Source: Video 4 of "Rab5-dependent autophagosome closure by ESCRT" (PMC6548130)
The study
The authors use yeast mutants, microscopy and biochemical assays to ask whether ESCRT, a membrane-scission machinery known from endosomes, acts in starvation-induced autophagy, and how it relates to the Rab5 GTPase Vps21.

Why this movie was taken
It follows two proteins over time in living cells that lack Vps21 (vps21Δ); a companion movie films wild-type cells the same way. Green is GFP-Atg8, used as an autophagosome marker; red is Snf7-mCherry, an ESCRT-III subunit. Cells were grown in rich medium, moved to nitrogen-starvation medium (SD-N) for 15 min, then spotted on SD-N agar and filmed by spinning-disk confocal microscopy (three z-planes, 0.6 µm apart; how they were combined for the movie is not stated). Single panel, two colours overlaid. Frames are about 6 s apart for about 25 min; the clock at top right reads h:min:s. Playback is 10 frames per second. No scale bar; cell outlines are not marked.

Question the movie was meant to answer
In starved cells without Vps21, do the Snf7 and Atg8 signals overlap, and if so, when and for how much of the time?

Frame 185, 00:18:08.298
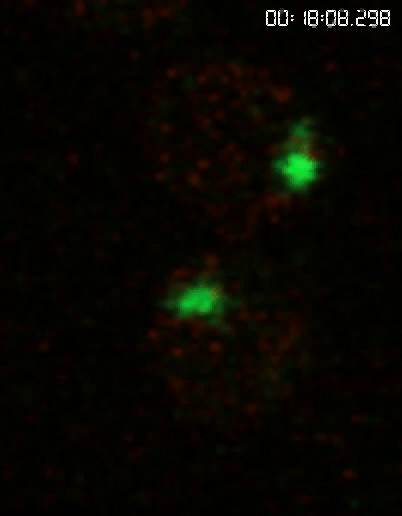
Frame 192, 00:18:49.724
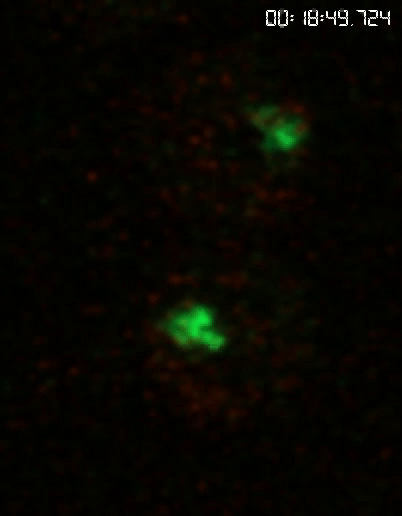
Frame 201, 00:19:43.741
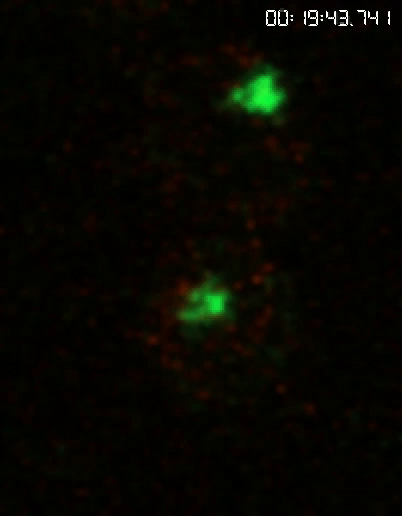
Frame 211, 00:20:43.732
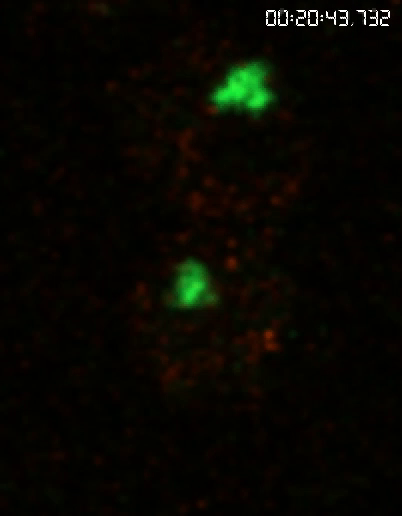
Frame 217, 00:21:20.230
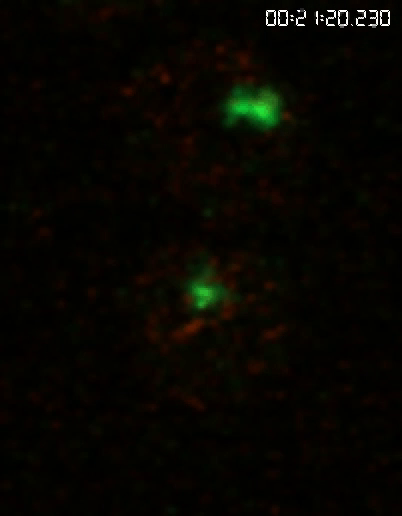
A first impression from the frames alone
Separate Atg8 bodies gather into one lasting cluster. Seen: at 16:45 a small Atg8 body lies well apart from the main one. The main body carries an adjoining smaller part by 18:08, is a bright body plus extension around 18:49-18:55, and is one large lobed mass from 19:37 to 20:43. Earlier contacts, such as those at 7:51-8:31, came apart again. Inference: the change from reversible touching to lasting association suggests that stalled autophagic membranes become tethered over time, by a vacuole contact, a sticky unsealed rim or unpaired fusion machinery. The identity of each body across the focus gaps is not proven.

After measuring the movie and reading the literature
Separate autophagy spots become rarer in two cells
In the two starved yeast cells filmed without Vps21, separate spots of the autophagy protein Atg8 were seen less often later on, and in one cell a small spot met a larger one and a single lumpy mass followed, but nothing shows that the spots became tethered, and clusters of such spots are already known in this mutant.

Yeast lacking the Rab5 protein Vps21 leave autophagosomes unclosed, and when starved they collect them beside the vacuole. The question is whether separate Atg8 bodies in this movie pass from passing contact to lasting association.

What speaks against it comes first. The small body cannot be followed through the key frames, and three planes 0.6 µm apart miss much of a yeast cell. The upper cell's final stretch with no separate body is 74-75 frames at three thresholds (P about 0.01) but only 20 at three lower ones (P 0.25-0.35), because a weak spot appears at frame 230. The lower cell's end test is likewise split. The main body brightened before the contact, from 149k to 243k grey units, and only to 293k afterwards. The stretch was picked after looking. There is no vacuole marker, so no tether is tested.

What is seen: in 1 of 2 cells, once, a dim body 50-87 px from the main one at frames 169-176 vanishes at 177, the main body is suddenly long at 178, a tail adjoins it until 187, and after a dim spell one lobed mass remains. An earlier contact had come apart.

Counting adds something. In 2 of 2 vps21Δ cells, at all six thresholds, separate bodies were rarer in the second half: upper 0.24-0.43 to 0.05-0.14, lower 0.14-0.29 to 0.01-0.08 of frames. This was not so in the 1 vps4Δ cell or in either of 2 wild-type cells. Real small bodies pasted into the late frames were found in 74 of 74 frames at thresholds 20 and 25, so in-slab bodies were not simply missed; the dimmest was lost at threshold 35. Two cells from one movie are not a population, and vps4Δ, which also fails to close autophagosomes, does not share the trend.

The paper says such clusters are several Atg8 dots moving independently, plots only Snf7-Atg8 overlap from this movie (Fig. 8 D), and shows vps21Δ clusters as end-point stills in about 60-75% of cells (Figs S4, S6). The 2017 paper reports the same clusters and moving autophagosomes; the 2022 paper follows their later entry into the vacuole. I read passages, and the 2014 paper could not be opened.

The cluster is therefore known. Ordinary movement, overlap and focus loss explain it best (about 60%). A real shift to lasting association is possible (about 18-25%), with its cause untested. Full-depth imaging of many vps21Δ cells, scoring separations against time, would decide.

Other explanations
1. Real shift to stable gathering or tethering (about 25%). For: decline in 2 of 2 vps21Δ cells, not in 1 vps4Δ or 2 WT cells. Against: vps4Δ also fails to close autophagosomes yet shows no shift; end-of-movie test fails at low thresholds in both cells; one traced event; cause untested.
2. Small body left the focal slab or faded and never joined (about 30%, part of the main explanation). For: its peak drops from 113 to 22 between frames 171 and 172, and it is missing at 177. Against: elongation at 178 and tail at 179-187 appear on its side. Bleaching was not measured in green; red background fell from 11.1 to 9.1.
3. One large membrane changing shape (about 10%). For: growth before contact. Against: visibly two-part at 192-195.
4. Display, splicing or saturation artefact (under 5%): no evidence found.
Rival 2 overlaps the main explanation, so figures do not add to 100.

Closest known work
Nearest: PMC6548130 (source, passages opened), clusters of independently moving Atg8 dots, stated for vps4Δ and for vps21Δ from earlier work. PMC5626503 (passages opened): about 65-75% of starved vps21Δ cells have clusters near the vacuole, with individual autophagosomes moving through the cytosol. PMC9562215 (passages opened): vps21Δ clusters outside vacuoles at 2 h, entering later, 1-min time-lapse after 1 h. PMC10607680 (passages opened): vps21Δ and snf7Δ clusters between 2 and 8 h. PMC12143387 (abstract only): HOPS-locked clusters in Drosophila, an analogy only. PMC4196867 (id from memory for the 2014 vps21Δ paper, not in the open collection); its time-lapse remains unchecked. Left as possibly new: only the fall, in two cells, in how often separate bodies are seen during the first 25 min of filming.

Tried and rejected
Growth of the mass mainly by addition of the small body: rejected, since brightness rose first. A long final quiet stretch as proof of lasting joining: rejected, threshold-dependent in both cells. Late loss of detection sensitivity inside the slab as the reason for missing bodies: rejected for bodies of peak 34 or more at thresholds 20 and 25 by pasting real bodies into late frames. The same decline in another closure mutant: not found in the 1 vps4Δ cell. Repeated frames and saturation: not found. My first report said the lower cell's decline was convincing at only one threshold; that holds for the end test (two of six thresholds), while the half-to-half fall holds at all six.

